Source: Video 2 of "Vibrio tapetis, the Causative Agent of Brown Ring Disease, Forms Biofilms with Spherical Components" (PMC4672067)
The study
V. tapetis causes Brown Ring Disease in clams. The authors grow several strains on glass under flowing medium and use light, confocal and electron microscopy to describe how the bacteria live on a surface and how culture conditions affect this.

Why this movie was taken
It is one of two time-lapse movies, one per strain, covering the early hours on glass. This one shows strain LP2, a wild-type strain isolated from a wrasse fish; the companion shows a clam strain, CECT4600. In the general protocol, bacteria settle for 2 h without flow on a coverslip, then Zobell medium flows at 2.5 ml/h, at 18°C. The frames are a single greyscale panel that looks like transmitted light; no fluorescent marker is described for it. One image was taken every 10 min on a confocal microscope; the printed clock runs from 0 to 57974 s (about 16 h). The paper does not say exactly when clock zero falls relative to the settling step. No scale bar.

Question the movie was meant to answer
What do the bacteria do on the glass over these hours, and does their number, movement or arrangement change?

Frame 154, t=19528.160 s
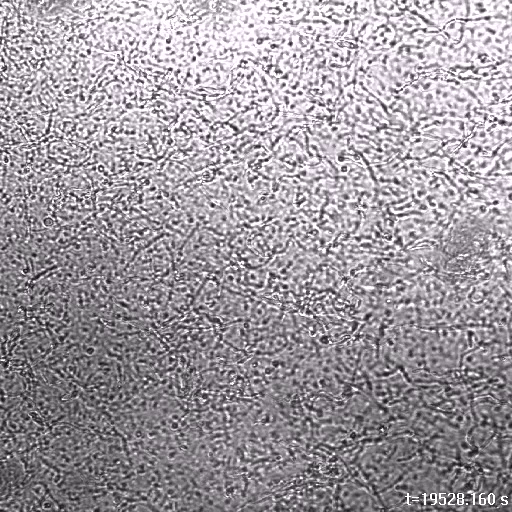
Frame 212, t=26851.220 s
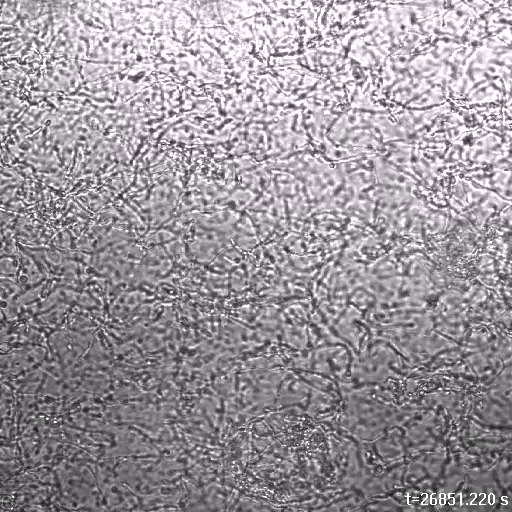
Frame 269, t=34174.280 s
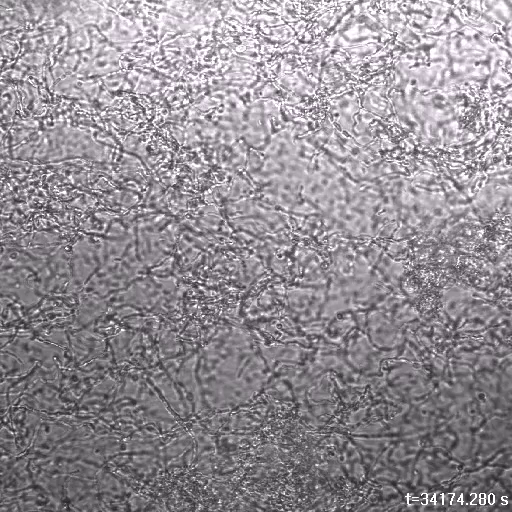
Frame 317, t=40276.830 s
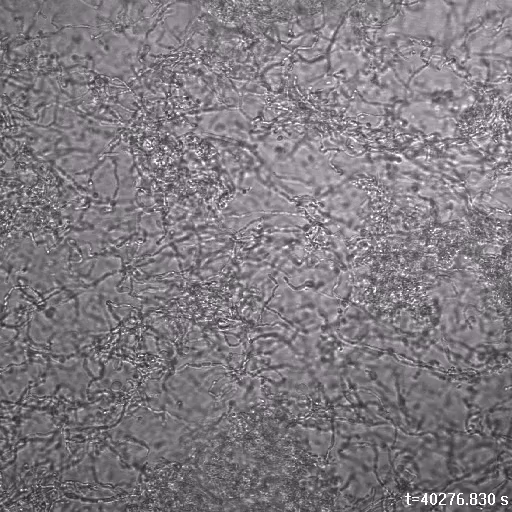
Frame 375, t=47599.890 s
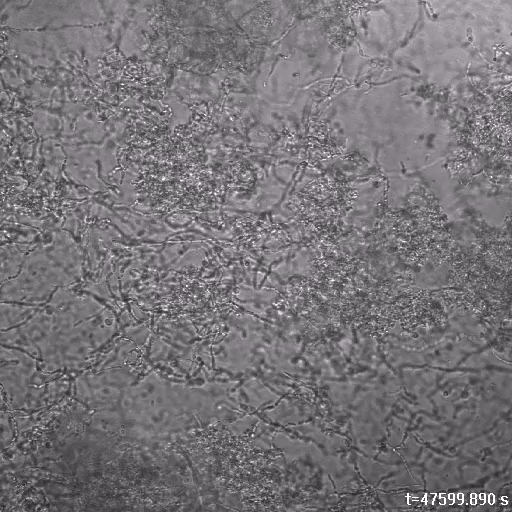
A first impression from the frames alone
The central clump traces back to a knot in the thread mesh hours earlier. Seen: single threads change between images, but a dense crossing region recurs in roughly the same place from about 23,000 s, looks grainy by about 33,000 s and is the central mass by about 38,000 to 41,000 s. The notes describe clumps only once they are obvious. Inference: clump positions may be set early by persistent anchored knots that catch or retain cells while free threads turn over. If so, late patchiness is inherited from the first mesh and is not random late aggregation.

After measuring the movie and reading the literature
Late bacterial clumps only partly match earlier tangles
In one film of Vibrio tapetis strain LP2 on glass, a central clump sits where a tangle of threads was seen about 4 hours before, but across the field the tangles of that early time predict later clumps only weakly, and the link is lost when tangles at the image border are left out.

What went against the finding comes first. The reader proposed that knots in the LP2 thread mesh at about 23,000 s set the positions of later clumps. The shuffled-map test does not support that over the full interval: fine texture at 23-25 ks is only marginally related to texture at 39-41 ks (r=0.15, p=0.08) and not to 44-46 ks (0.10, p=0.21); thread area predicts no later grain. Of 12 early knots, 7 lie in the top fifth at 39-42 ks, but without border knots only 2 of 5 do (p=0.27). Allowing movement does not rescue the link. A tracker that walks the central mass back to the early knot does no better than trackers started at random. One large mass, at the right, had no early knot.

What stands is the local description and a shorter memory. The central dense zone is visible from 23-24 ks, granular by 33 ks and compact by 38-41 ks; its texture rank is 0.84, then 0.90-0.98, although it was 0.80 before the mesh formed. Texture at 32-34 ks predicts 39-41 ks (r=0.49, p<0.004), so the measure detects real persistence. Knots at 27-29 ks match masses at 39-42 ks in 7 of 12 cases, interior 4 of 6 (p=0.018), whereas pre-mesh peaks match in 2 of 17. Looking back, 4 of 6 late masses stand on dense sites at 23-26 ks and 1 of 6 at 11-14 ks. Map memory is 8-9 ks.

Continuity of cells is not shown: image-to-image pixel correlation at the site is ordinary until about 38 ks. Fixed dirt is shared by both movies and spoils a dark-area measure; fine texture from before the mesh predicts nothing later.

My reading is a continually remodelled, cohesive patchwork in which the pattern is inherited over two to three hours and mostly rewritten beyond that. Cohesion, anchoring and retention of cells are inference. This is one field of one strain; the companion strain forms no mesh, so it cannot repeat the test.

The paper reports LP2 mushroom-like structures after 10 h and detachment from 13 h from this movie and shows mounds at 24 and 48 h, but not where they begin. Early clusters giving later mushrooms is known in P. aeruginosa; colonies that move and merge are known too. What is left as new is a short-range link in a single field, of low interest.

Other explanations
(1) Anchored knots set most clump positions by 23 ks (about 10%). For: central site; 4 of 6 late masses on dense sites at 23-26 ks; 7 of 12 knots with border included. Against: interior 2 of 5, decay of correlation, no effect of thread area, right mass unpredicted, knots ending at percentiles 0.05, 0.16 and 0.37.
(2) New material collecting independently at the same place (about 10%). For: low pixel correlation before 38 ks, uninformative tracking. Against: significant short-range map correlation.
(3) Fixed dirt, shading, tilted focus or border effects (about 15% as main cause of the long-range signal). For: same hook and bar in both movies; dark-area measure correlates from 11-13 ks to 39-41 ks (r=0.23, p=0.004); loss of the 23-26 ks knot signal without the border, although that also cuts the sample; 23-26 ks interior knots tend to lie on pre-mesh textured sites (3 of 5, p=0.05). Against: pre-mesh fine texture predicts nothing at 39-42 ks (r=-0.06; 2 of 17), and the short-range link survives detrending and the border cut from 27-29 ks.
(4) Founding microcolonies grown up. Against: H maps at 2-17 ks do not predict 34-43 ks (r -0.26 to 0.04). A confluent layer may hide a link.

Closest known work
Nearest opened: PMC5017200 (passages), P. aeruginosa model: immotile microcolonies grown clonally become mushroom stalks and motile cells form caps. Same: earlier cluster, later mass at that place. Differs: clonal colonies, not knots in a thread mesh.
PMC4672067 (opened): same movie; reports the late structures and detachment, not their origin.
PMC8481357 (passages): Flavobacterium johnsoniae microcolonies migrate and merge. Same: positions are not fixed early. Differs: gliding colonies.
PMC6313714 (passages): V. tapetis CECT4600 transcriptomics; nothing on LP2 clump origin in the passages found.
PMC5856753, PMC5871757: titles and openings only, not opened.
Ten searches returned no paper on knots of a bacterial thread mesh predicting later clumps. Left as new: only a short-range, single-field link in LP2.

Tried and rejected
Backward hill-climb from the central mass: random starts do as well. Shifts up to 32 px: 23-24 ks to 40-45 ks stays non-significant (p 0.17-0.78). Medium-scale texture and thread area as predictors: no effect from 23-25 ks. Dark-area map: rejected, pre-mesh frames correlate too. The first knot test (p=0.02) used independent random points; replaced by whole-pattern shifts, thresholds and a border cut. A large parameter sweep returned nothing and was rerun smaller. Movie 1 map correlation is contaminated by fixed shading and is not used as a control.

